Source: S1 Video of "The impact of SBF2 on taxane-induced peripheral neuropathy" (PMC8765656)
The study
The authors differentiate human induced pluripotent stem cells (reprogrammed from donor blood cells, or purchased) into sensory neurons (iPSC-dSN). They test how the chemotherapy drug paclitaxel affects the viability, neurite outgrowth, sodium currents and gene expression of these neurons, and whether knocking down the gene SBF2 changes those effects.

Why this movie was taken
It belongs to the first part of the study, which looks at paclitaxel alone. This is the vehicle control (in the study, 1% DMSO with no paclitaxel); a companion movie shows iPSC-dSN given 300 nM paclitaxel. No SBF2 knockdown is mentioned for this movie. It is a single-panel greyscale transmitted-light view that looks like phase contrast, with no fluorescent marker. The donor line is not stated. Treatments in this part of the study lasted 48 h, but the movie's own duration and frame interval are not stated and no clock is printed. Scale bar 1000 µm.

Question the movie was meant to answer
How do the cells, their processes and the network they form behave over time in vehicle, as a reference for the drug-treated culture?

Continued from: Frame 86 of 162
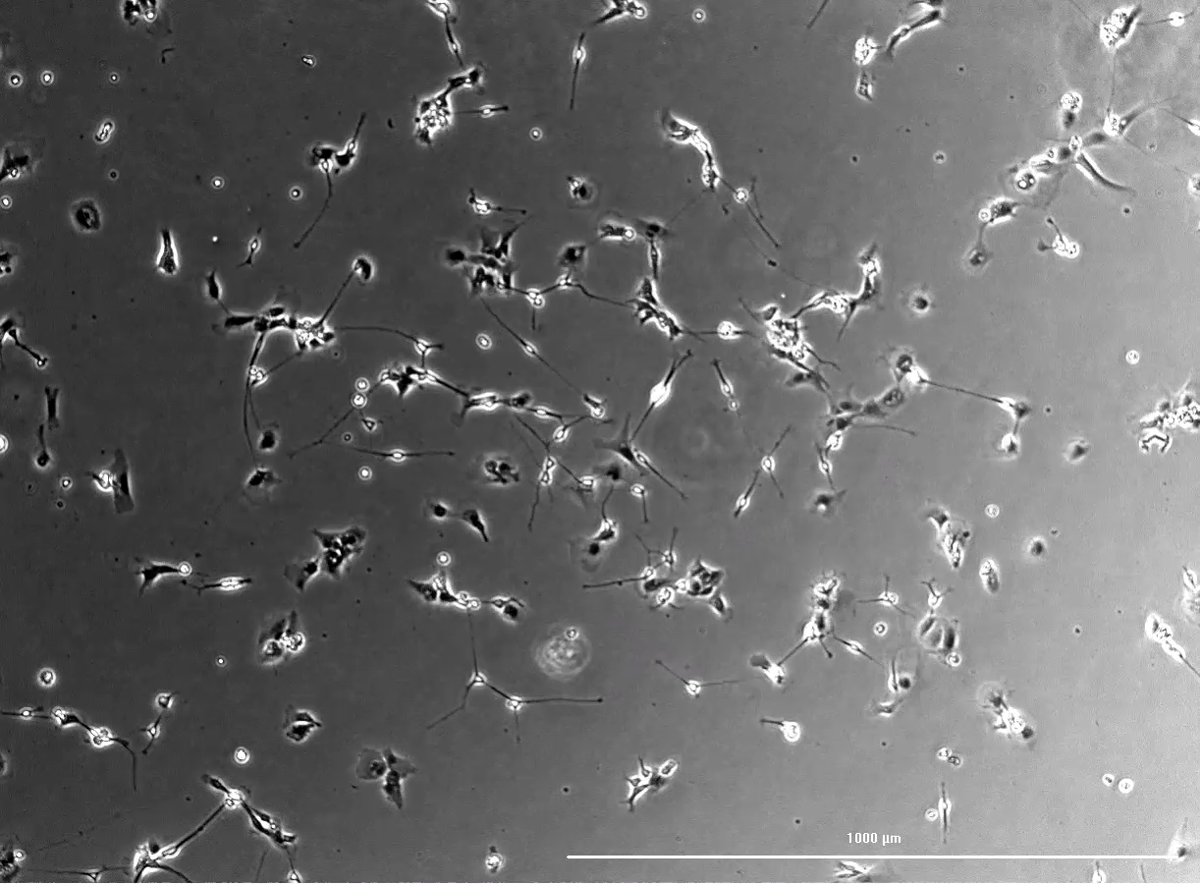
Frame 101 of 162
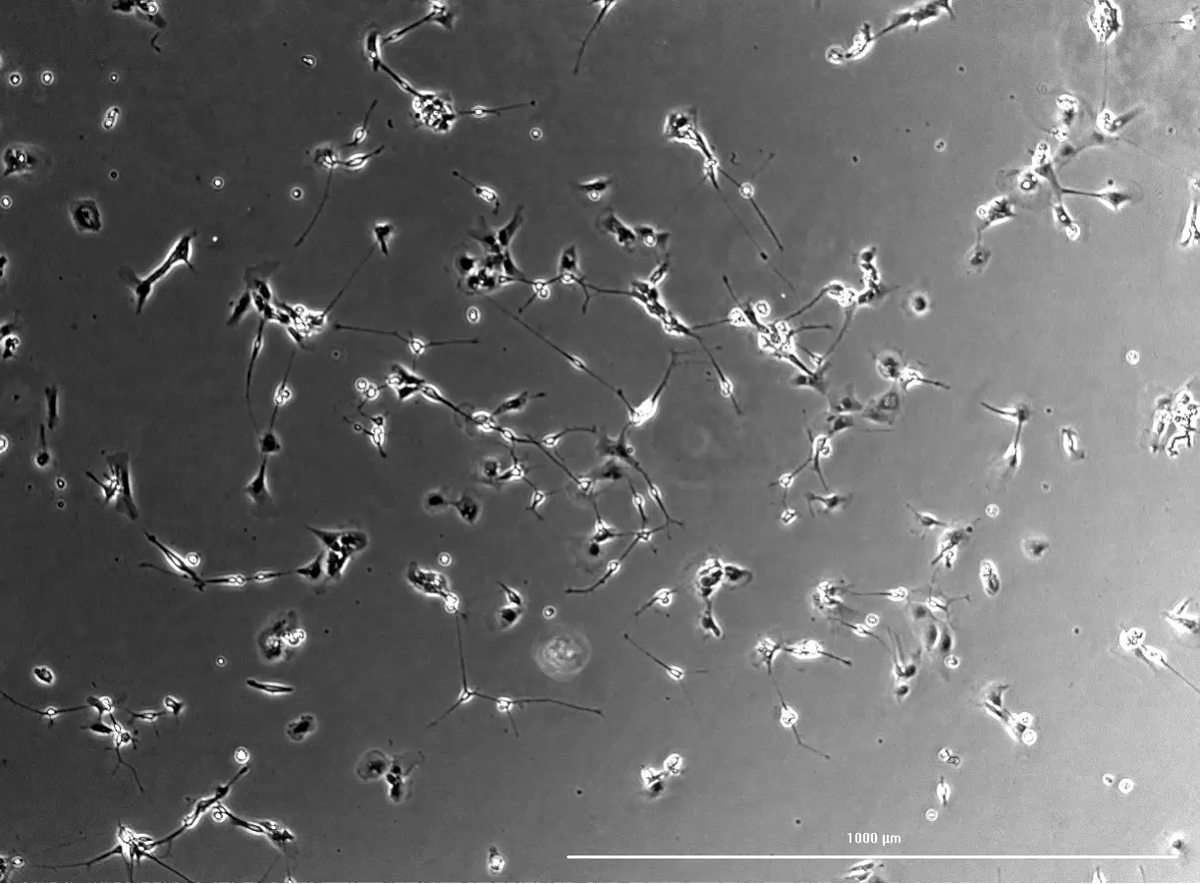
The neurons are gathering into longer chains around the central route, while some long neurites elsewhere collapse. A neuron leaves the lower spread-cell group and joins the small neurons above it, so the central chain now curves down through several somas. An oblique bipolar neuron lengthens from roughly 225 to 290 µm, with its lower tip reaching a bright spindle cell. Toward the lower left, two neurons join a dark-cell group, and dark cells also align beneath the far-left group's descending process, again suggesting mixed-cell bridges.

Below the left-hand cluster, a bipolar neuron stretches to about 215 µm and touches a neighbouring neurite; by the next image its far end has released and the cell has shortened toward that contact, and it later compacts there. This again fits tension, probably actomyosin-driven. On the right, a neurite spanning about 185 µm between cells persists, then is lost late. The neuron that had met the far-left group separates yet stays extended, so collapse depends on more than partner loss, probably including substrate adhesion.

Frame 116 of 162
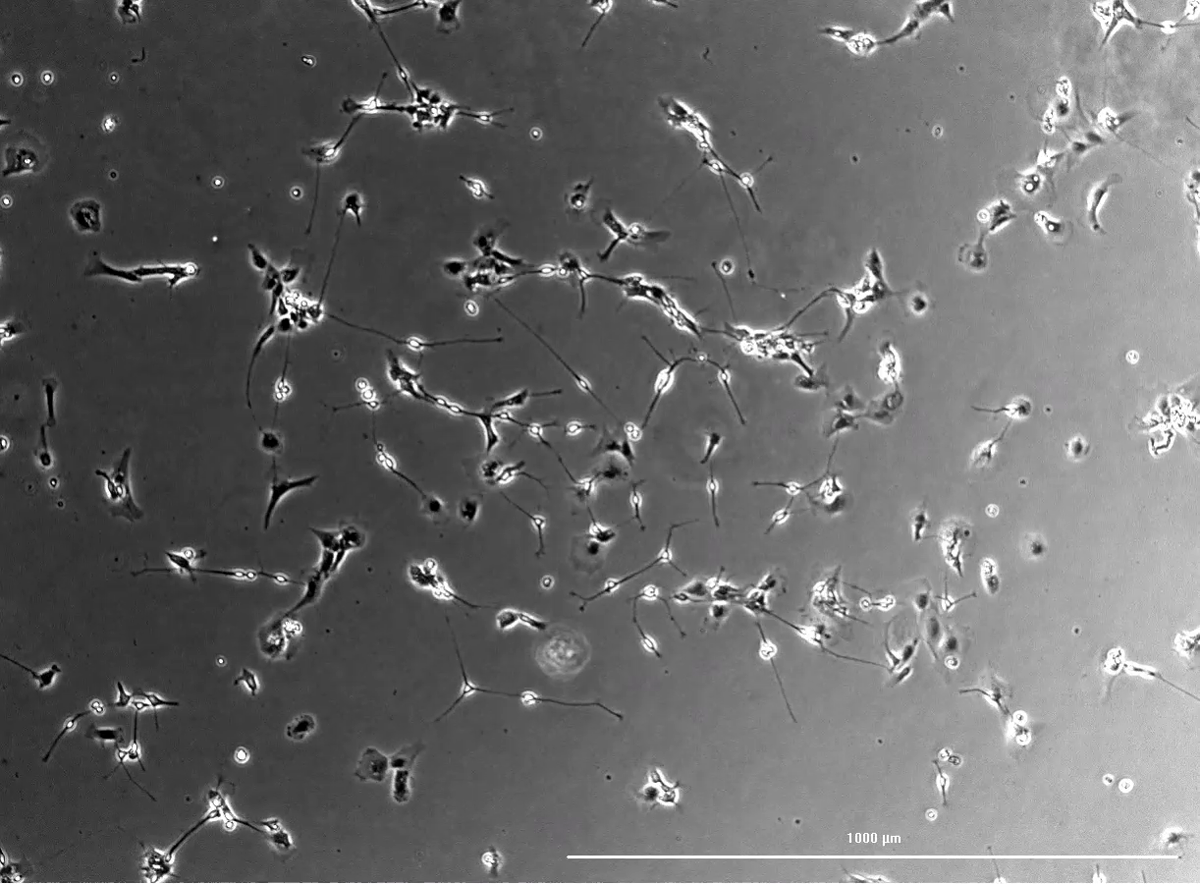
The neurons are consolidating their groups into thicker multicellular chains while thinner central connections come apart. The upper group and right-hand cluster become joined by an almost continuous string of bright and dark cells. Lower down, a compact group spreads, meets the neighbouring cells by about frame 111, then lengthens with them into a chain. Adhesion between moving cells probably builds these links as much as neurite outgrowth does.

The bright spindle at the oblique neuron's tip resolves into at least two cells: a rounded part stays there while an elongated soma moves away and meets a neighbour's process. The oblique neuron barely changes length, so it does not depend on the spindle's pull.

The curved central chain fragments, releasing an extended bipolar neuron. The elongated cluster also loses its long descending neurite, yet the freed arm stays nearly full length, again suggesting support from substrate adhesion and internal microtubules.

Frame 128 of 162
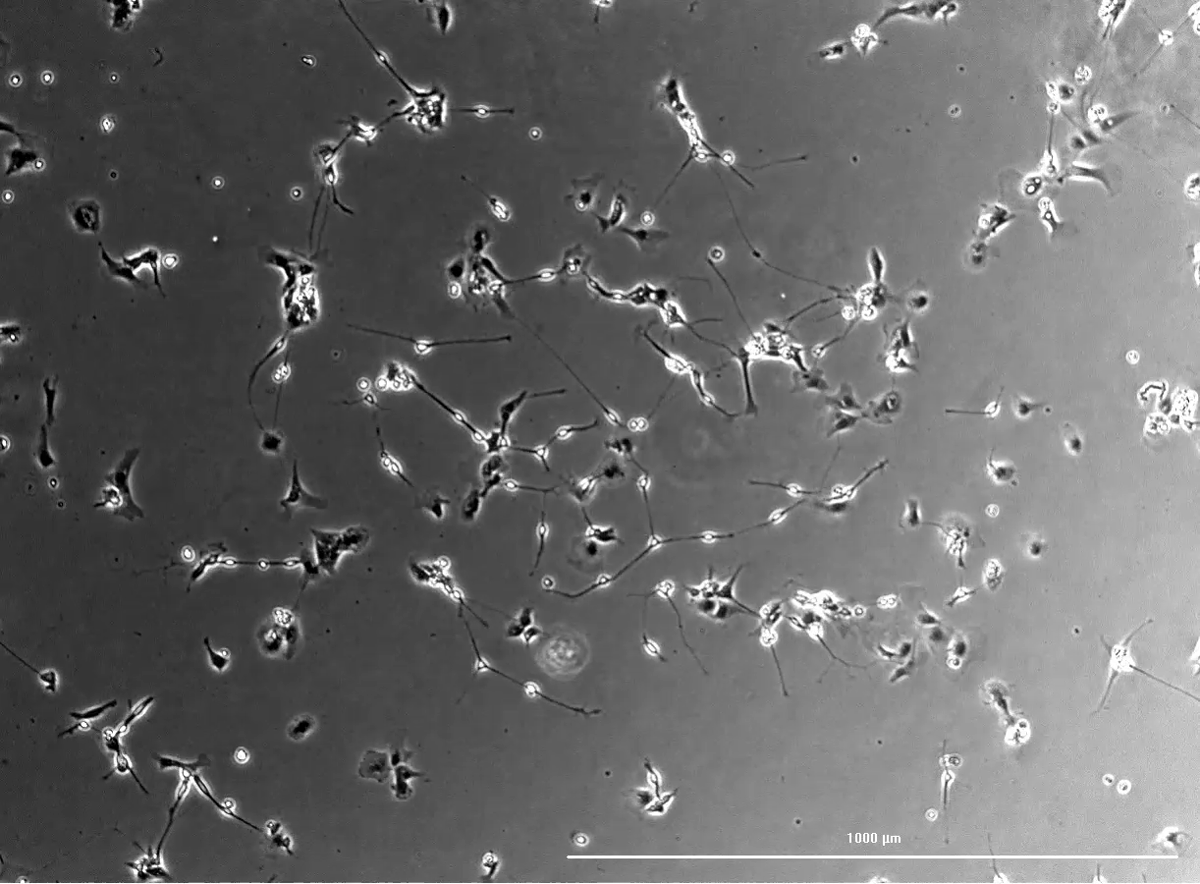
The neurons are now linking small groups into long relays. Below the centre, a branched neuron reaches the pair to its right by about frame 122, and several somas end up strung along roughly 600 µm. Descending processes from the upper-left group also reach the far-left group by the end, and the top-centre group's long neurite meets the cells beside the right-hand cluster.

The two-soma chain freed from the elongated cluster reconnects late, as the nearer soma shifts roughly 80 µm toward the cluster and the outer one only about 20 µm. Its earlier loss was therefore reversible, and contact again coincides with a pull, probably actomyosin tension. The oblique neuron's soma slides about 70 µm along its process while the process itself persists. This resembles soma translocation in migrating neurons of other types, which is driven by actomyosin and dynein (PMC11790904).

Losses continue: the far-left group's neurite contact is lost early yet the bipolar neuron it had met stays extended to about 265 µm, and the string between the upper group and right-hand cluster thins.

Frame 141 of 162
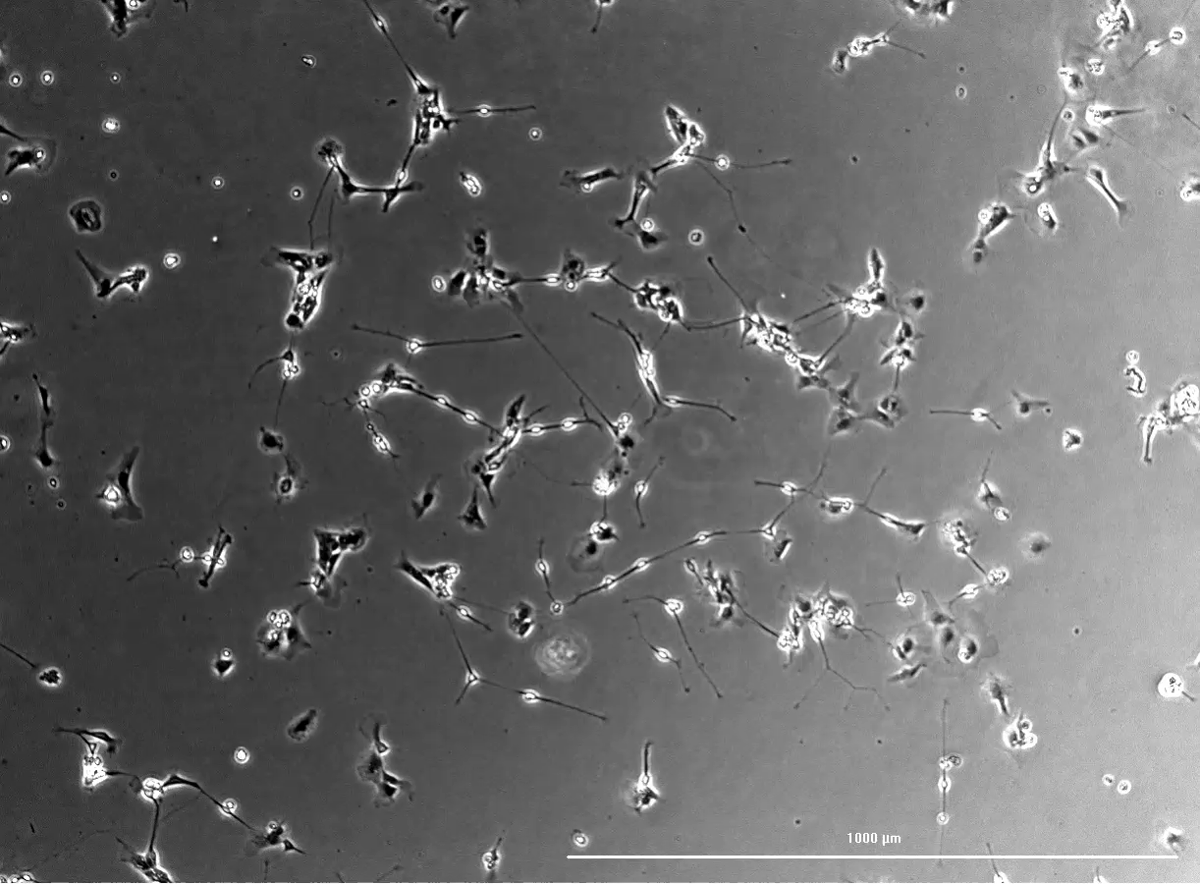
The neurons are rerouting the long relay below the centre, showing how strongly tension probably shapes the network. Its branched soma has released the upward process by frame 138, and the remaining somas fall into a nearly straight line. The forked shape was therefore probably a balance of pulls. The relay's right-hand pair also separates from the main line.

Near the right edge, a star-shaped neuron keeps its long arms through frame 135, then rounds up with only one arm left by frame 136. Its soma next moves roughly 85 µm toward that arm by frame 141, while the arm's tip stays put and the arm shortens. This order fits loss of adhesion on one side followed by a pull, probably actomyosin-driven, toward the remaining anchor.

Contacts form elsewhere: the central multicellular chain reaches the oblique neuron's terminal group, and a lower-right cluster sends out a longer, forked neurite. Dark spread cells also lengthen a U-shaped bridge beside the top-left group. The lower-left soma chain breaks, while an isolated bipolar neuron holds about 275 µm.

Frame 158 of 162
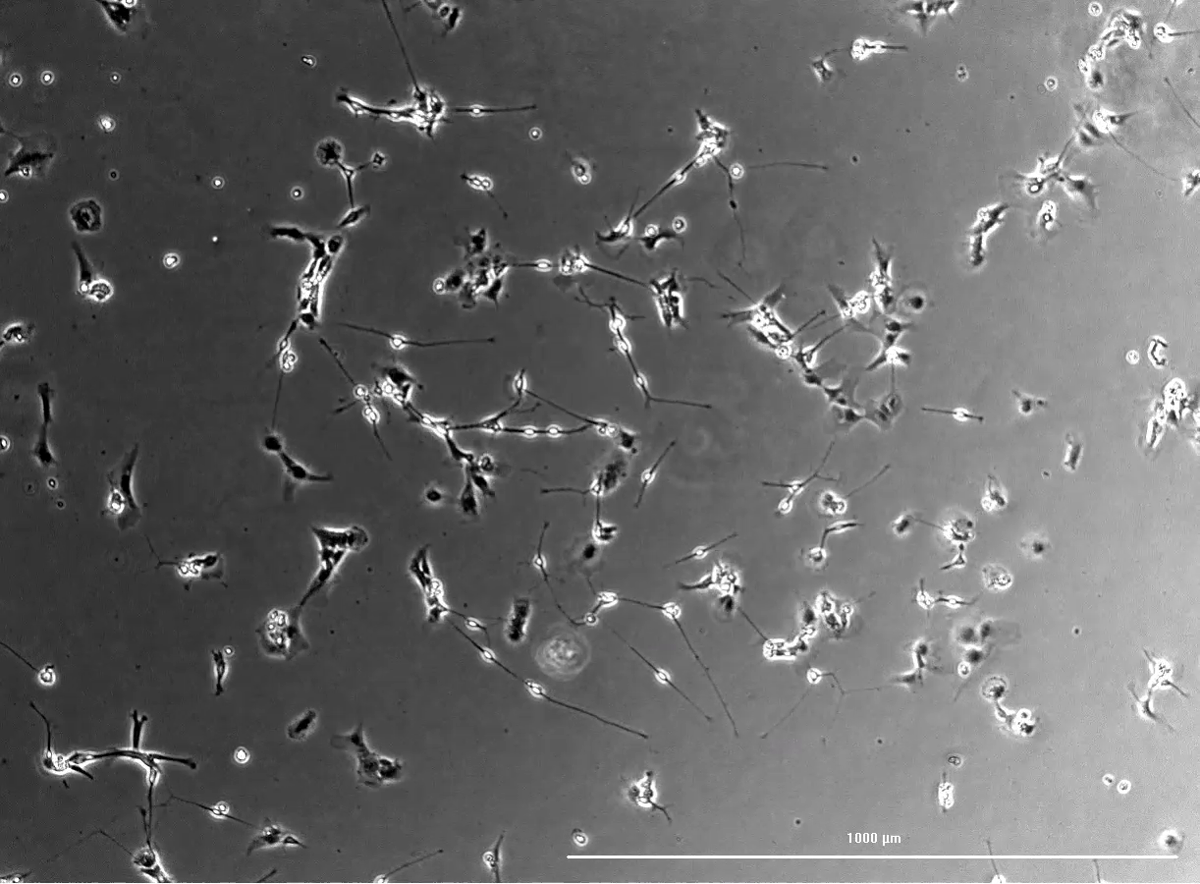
The neurons are redistributing tension again: old bridges give way while other cells align into straighter chains. The oblique neuron holds its long process through frame 155, by which time a soma-like body has appeared on it beside the neighbouring spindle cell; by frame 156 the upper stretch is gone. The body then shifts about 50 µm per image toward the central chain and touches one of its processes, so the strand joining it to the terminal group lengthens from about 70 to 160 µm. The upper anchor has failed, but the remaining strand is drawn out rather than recoiling, probably by adhesion and traction at the central chain; phase contrast cannot show whether the body is the oblique neuron's soma or another cell.

The relay below the centre and the U-shaped bridge of dark spread cells also break late, so even mixed-cell bridges are reversible. Meanwhile the two somas below the elongated cluster lose their fork and straighten into a chain of roughly 380 µm. A soma also emerges from the lower-right cluster into its forked neurite, consistent with translocation along an established process.

The bipolar neuron sustains roughly 265 to 280 µm throughout. Its tip comes to the edge of the far-left group by frames 153 to 156 and draws back slightly by 158.

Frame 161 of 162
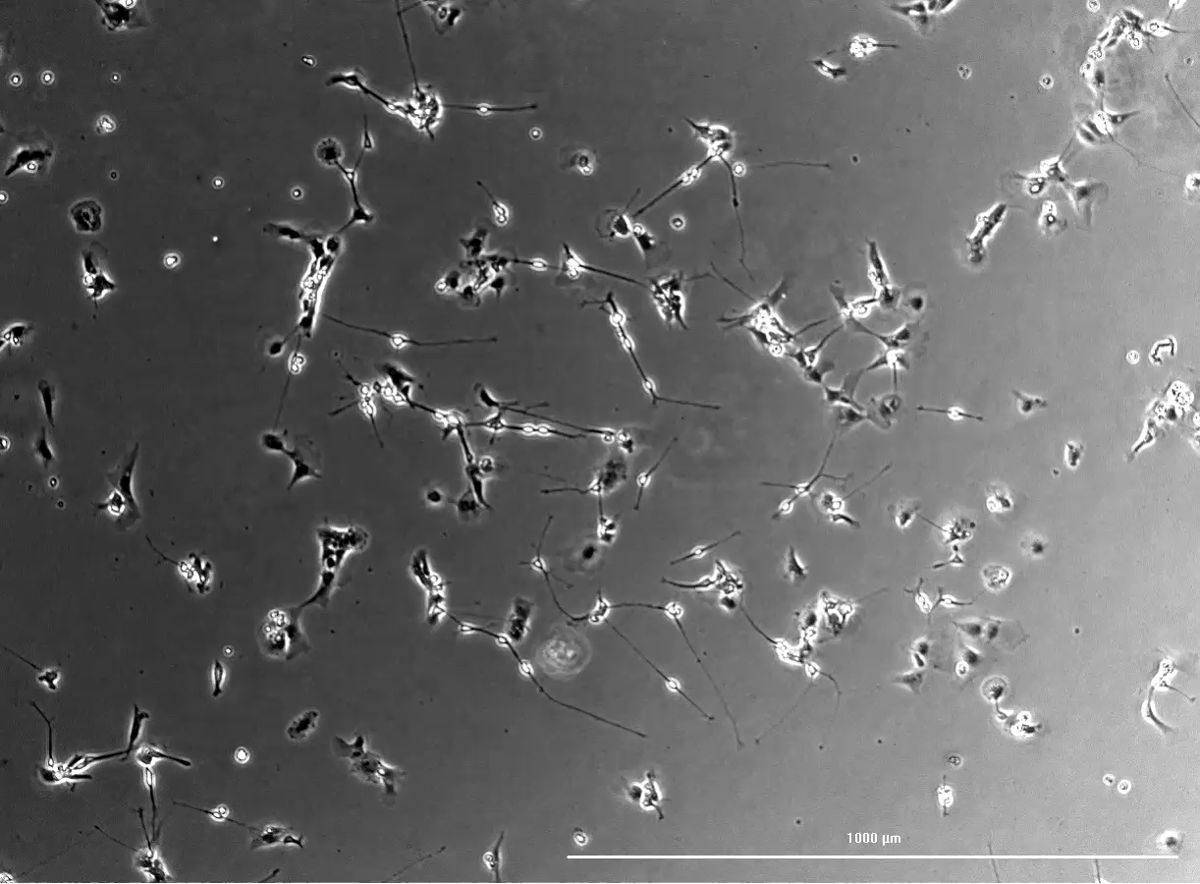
The neurons redistribute tension once more, and the culture ends without settling into a fixed network. The bipolar neuron extends from about 260 to 290 µm, its tip returning to the base of the far-left group while its soma stays put. Near that tip, another cell's upward process withdraws. In the central chain, the soma-topped peak collapses and the lower strand loses its right-hand contact; an upper process still spans the gap, so the bridge is rerouted rather than lost.

Below the elongated cluster, the two somas give up their direct process to it and fall into line with a third soma beside it. The inner soma shifts about 35 µm sideways; only the outer one moves nearer the cluster, by about 35 µm, while its distal neurite tip holds. That outer movement fits translocation along an anchored process, probably driven by actomyosin and motors, while the new line suggests that the shorter neighbouring contact took over the load.

These shifts are one step between consecutive images, each held for two or three movie frames throughout, so they show the usual turnover and not a late burst. Vehicle cells sustain long neurites alongside continual contact turnover, the reference for paclitaxel.

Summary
Sensory neurons extend neurites, probably through actin-driven growth cones with microtubules consolidating behind them. Contacts and adhesions then probably carry tension that moves cell bodies. In frame 1, short-processed neurons and small clusters lie among dark spread cells, probably non-neuronal. By frame 18 many neurites had lengthened around nearly still somas, and by frame 31 neurons had joined groups into chains.

From frames 46 to 101 they exchanged partners: contacts formed, somas moved toward remaining anchors, and freed neurites either shortened or stayed extended. The central cluster-to-cluster link outlasted many neighbours, holding through at least frame 86. Dark cells aligned along the central bridge by frame 86. Relays reached roughly 600 µm by frame 128, then partly broke by frame 158.

At frame 161 neurons carry some longer single processes and multicellular chains, but the network is still rearranging and total process length has changed little: an automated trace gives about 8.5 mm at the start and 9 to 10.5 mm later. Growth, adhesion and traction therefore coexist; actomyosin and motor involvement is inferred. The file holds 65 distinct images at a regular display rhythm. If they span the 48 h treatment, which is not stated, they lie about 45 min apart.

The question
The movie answers this well in qualitative terms. In vehicle, neurons stay motile, extend and withdraw neurites, and build longer but reversible chains. Frames 1, 31, 86 and 128 show the move from scattered contacts to long relays; frames 141 to 161 show continuing turnover. Single bipolar neurons span about 260 to 290 µm late on, and there is no culture-wide collapse of neurites. In the companion 300 nM paclitaxel movie, the same trace falls from about 9 mm to 3.5 mm, with much of the loss in the first few images, and many cells end rounded or clumped. The vehicle field therefore shows that such collapse is not simply what these cultures do over the recording. The trace is approximate, since it includes some dark cell bodies and, in the drug movie, a fixed debris fibre. It cannot give survival or absolute growth rates, and one field per condition shows no variation between wells.

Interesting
1. Somas slide along processes whose tips hold (frames 128 and 161), and one advanced before its tip had visibly met a partner (frames 18 to 31). In migrating neurons, leading-process extension alone can trigger actomyosin-driven soma translocation, and dynein also contributes (PMC11790904). I am fairly sure of the movement, unsure of the mechanism. Test: label nuclei and microtubules, then inhibit myosin II or dynein, with and without paclitaxel.

2. Dark spread cells align along neurites and precede or thicken bridges (frames 73 and 86). They may guide or reinforce connections, or simply follow the same tracks. I am moderately sure of the association; identity is unknown. Test: stain for peripherin and for glial or fibroblast markers, then deplete the cells or vary their number.

3. Some freed neurites shorten, while others stay long without visible partners (frames 61, 116 and 141). Substrate adhesion or microtubule stability may decide the outcome. I am confident that outcomes differ, but not why. Test: cut single contacts by laser on substrates of different laminin density while imaging microtubules and adhesions at a fixed interval, with and without paclitaxel.

